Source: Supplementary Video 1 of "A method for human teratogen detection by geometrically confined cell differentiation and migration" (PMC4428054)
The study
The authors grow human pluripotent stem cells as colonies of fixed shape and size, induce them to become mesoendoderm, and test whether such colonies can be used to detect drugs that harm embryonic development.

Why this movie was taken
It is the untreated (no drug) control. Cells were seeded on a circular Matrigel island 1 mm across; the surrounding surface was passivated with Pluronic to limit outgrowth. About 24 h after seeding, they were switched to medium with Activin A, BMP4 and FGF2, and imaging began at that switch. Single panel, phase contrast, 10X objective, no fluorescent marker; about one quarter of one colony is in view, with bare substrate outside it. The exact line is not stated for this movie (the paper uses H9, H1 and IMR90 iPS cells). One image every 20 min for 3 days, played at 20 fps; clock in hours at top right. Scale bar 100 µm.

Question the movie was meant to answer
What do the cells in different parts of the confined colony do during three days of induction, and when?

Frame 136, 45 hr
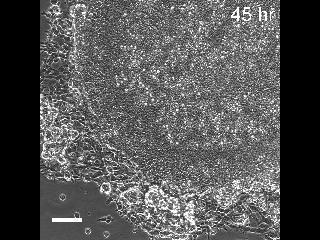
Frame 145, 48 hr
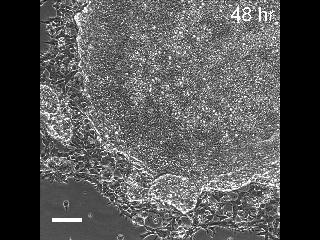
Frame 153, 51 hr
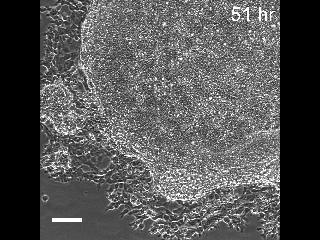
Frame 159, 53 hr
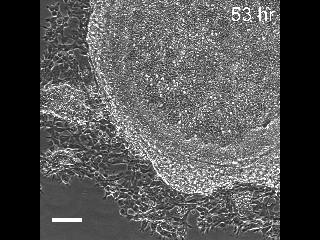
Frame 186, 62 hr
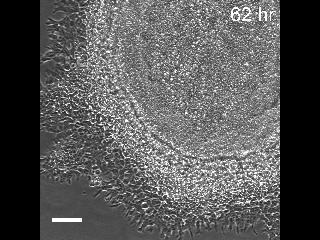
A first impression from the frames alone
The cohesive mass compacts, then loosens and spreads along its whole visible edge within a few hours. Frames: at 53-55 hr the mass has a smooth taut contour. By 59-63 hr that contour frays, the flank clump dissolves into separately outlined cells, and the dense edge moves outward, while the inner crease and deeper arc keep moving inward until the arc fades. Inference: this resembles dewetting followed by wetting of one tissue, with cell-cell adhesion or cortical tension falling relative to substrate grip. Near-simultaneous change in the clump and the main mass hints at a shared clock or medium-borne cue rather than local contact. It could be a second EMT-like phase, matrix laid down by the loose cells making the ground more adhesive, or crowding by division.

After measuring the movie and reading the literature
Stem cell ring tightens, then its edge loosens
On the third day of induction, the dense inner part of a round human stem cell colony stops shrinking, loses its crisp bright outline, and its edge shifts back outward, although it is not shown that its own cells move out.

Said first: the test the finding most needs, following cells out of the dense mass, cannot be run on this footage, and its stand-in does not support the mechanism in the control. After the reversal, none of six control sector-windows shows rim texture moving outward beyond error, and one moves inward while the edge there advances. The method is not blind: it recovers inward motion in nine of nine retreat windows across the induced movies.

What is seen is a real reversal of the outline. In five of five usable control sectors (seven tracked) the dense edge retreats, breaks at 52.5-56.5 h, and moves outward at 1.9-7.2 um/h. The bright halo falls from 11-14 grey levels to about zero by 61 h. One flank clump fades gradually and loses its outline. Deeper texture tends inward, 24 of 24 point estimates at 54-66 h, but no bootstrapped window excludes zero, and the trend is mixed after 66 h.

The penicillin G colony repeats the edge reversal in seven of seven sectors, breaking at 56.5-60.5 h. There, late rim flow is outward in two of three sectors; earlier, at 60-64 h, it is outward in none. Its halo starts falling before the reversal. In thalidomide the edge goes outward mainly in lower sectors, and the halo falls by about half. The uninduced colony also creeps outward in six of seven sectors but keeps its halo. Growth could therefore supply part of the advance, though not the lost outline.

Three causes remain: a loosening rim that re-spreads (about 40%), belt cells heaping against it (30%), and growth (20%). Belt brightening at every distance tested in the control favours heaping; the late penicillin G outflow favours re-spreading. Falling adhesion or tension, matrix deposition and a shared clock are untested; the paper's cadherin data are day-3 only.

The reversal is already plotted. Dashed lines in Figs 1d, 2b and 2d turn outward on day 3, and Fig. 1c shows the contour fraying. The text read mentions only outward, then inward migration. The other figures opened are endpoints, daily stills or uninduced or unpatterned controls. What is added is timing by sector, the halo measurement and a mostly negative flow test, from one colony per condition.

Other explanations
1. Belt cells pile up against the rim and shift the optical edge (30%). For: control belt brightens after 56-59 h at all four distances tested, 26-106 um outside the minimum edge (97 to 131 grey levels nearest, 85 to 94 farthest); rim texture is not outward there. Against: penicillin G brightens only at the nearer distances (91 to 113; farthest 80-82), with rim outflow in 2 of 3 late sectors.
2. Growth and crowding (20%). For: after fitted breaks the uninduced edge moves outward in 6 of 7 sectors at +1.0 to +3.7 um/h, overlapping the control's slower sectors. Against as sole cause: that colony's halo does not fall (14-18, later about 20).
3. Medium change, focus, or other (10% together). Medium is half-changed daily (Fig. 1a). Penicillin G frame 142 (47 h) is blurred as in a change, about 9-13 h before reversal; none was seen near 48 h in the control. A delayed response is untested. Slow optical blurring as the rim thickens could also lower the halo.
4. Matrix laid down by belt cells: untestable here; it could operate within the preferred reading.
Shared clock: not shown. Control breaks spread over 4 h in one colony, and only one clump was followed.

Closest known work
Nearest: PMC4428054 (source, opened) plots the outward turn in Figs 1d, 2b and 2d. Left as new: sector-by-sector timing, the measured halo loss, and the rim-flow test, which did not confirm outflow in the control.
PMC5561212 (opened, keyword passages): same assay, 30 compounds; describes inward migration by day 3, no re-spreading found.
PMC10064534 (opened, keyword passages): iPSC colony edges migrate outward after a ring barrier is removed under endoderm induction, with cadherin switching; no compaction then reversal in those passages.
PMC9468677 (opened, keyword passages): tissue surface tension and wetting framework in cancer-cell spheroids.
Abstracts only: PMC13120680 (cadherin switching in hPSC primitive streak), PMC11908352 and PMC12442610 (active wetting and fluidification), PMC5807051 (mouse micropattern EMT).

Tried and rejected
Withdrawn: any claim that control cells leave the mass, and that deeper layers demonstrably move opposite to the rim; bootstrap intervals do not support either. In penicillin G at 60-64 h deeper texture is inward in 3 of 3, but in 2 of 3 the peak is about the size of the 15-frame-lag null (0.25 vs 0.26; 0.21 vs 0.18), and at 64-69 h 0 of 3 exclude zero.
Single-cell tracking was not attempted. Clump texture autocorrelation was uninformative. Edge tracking before about 48 h jumps between the clump belt and the mass. A first edge-width measure was noisy and replaced by aligned halo contrast. A first flow script crashed and was rerun. Wetting searches were mostly off-topic.

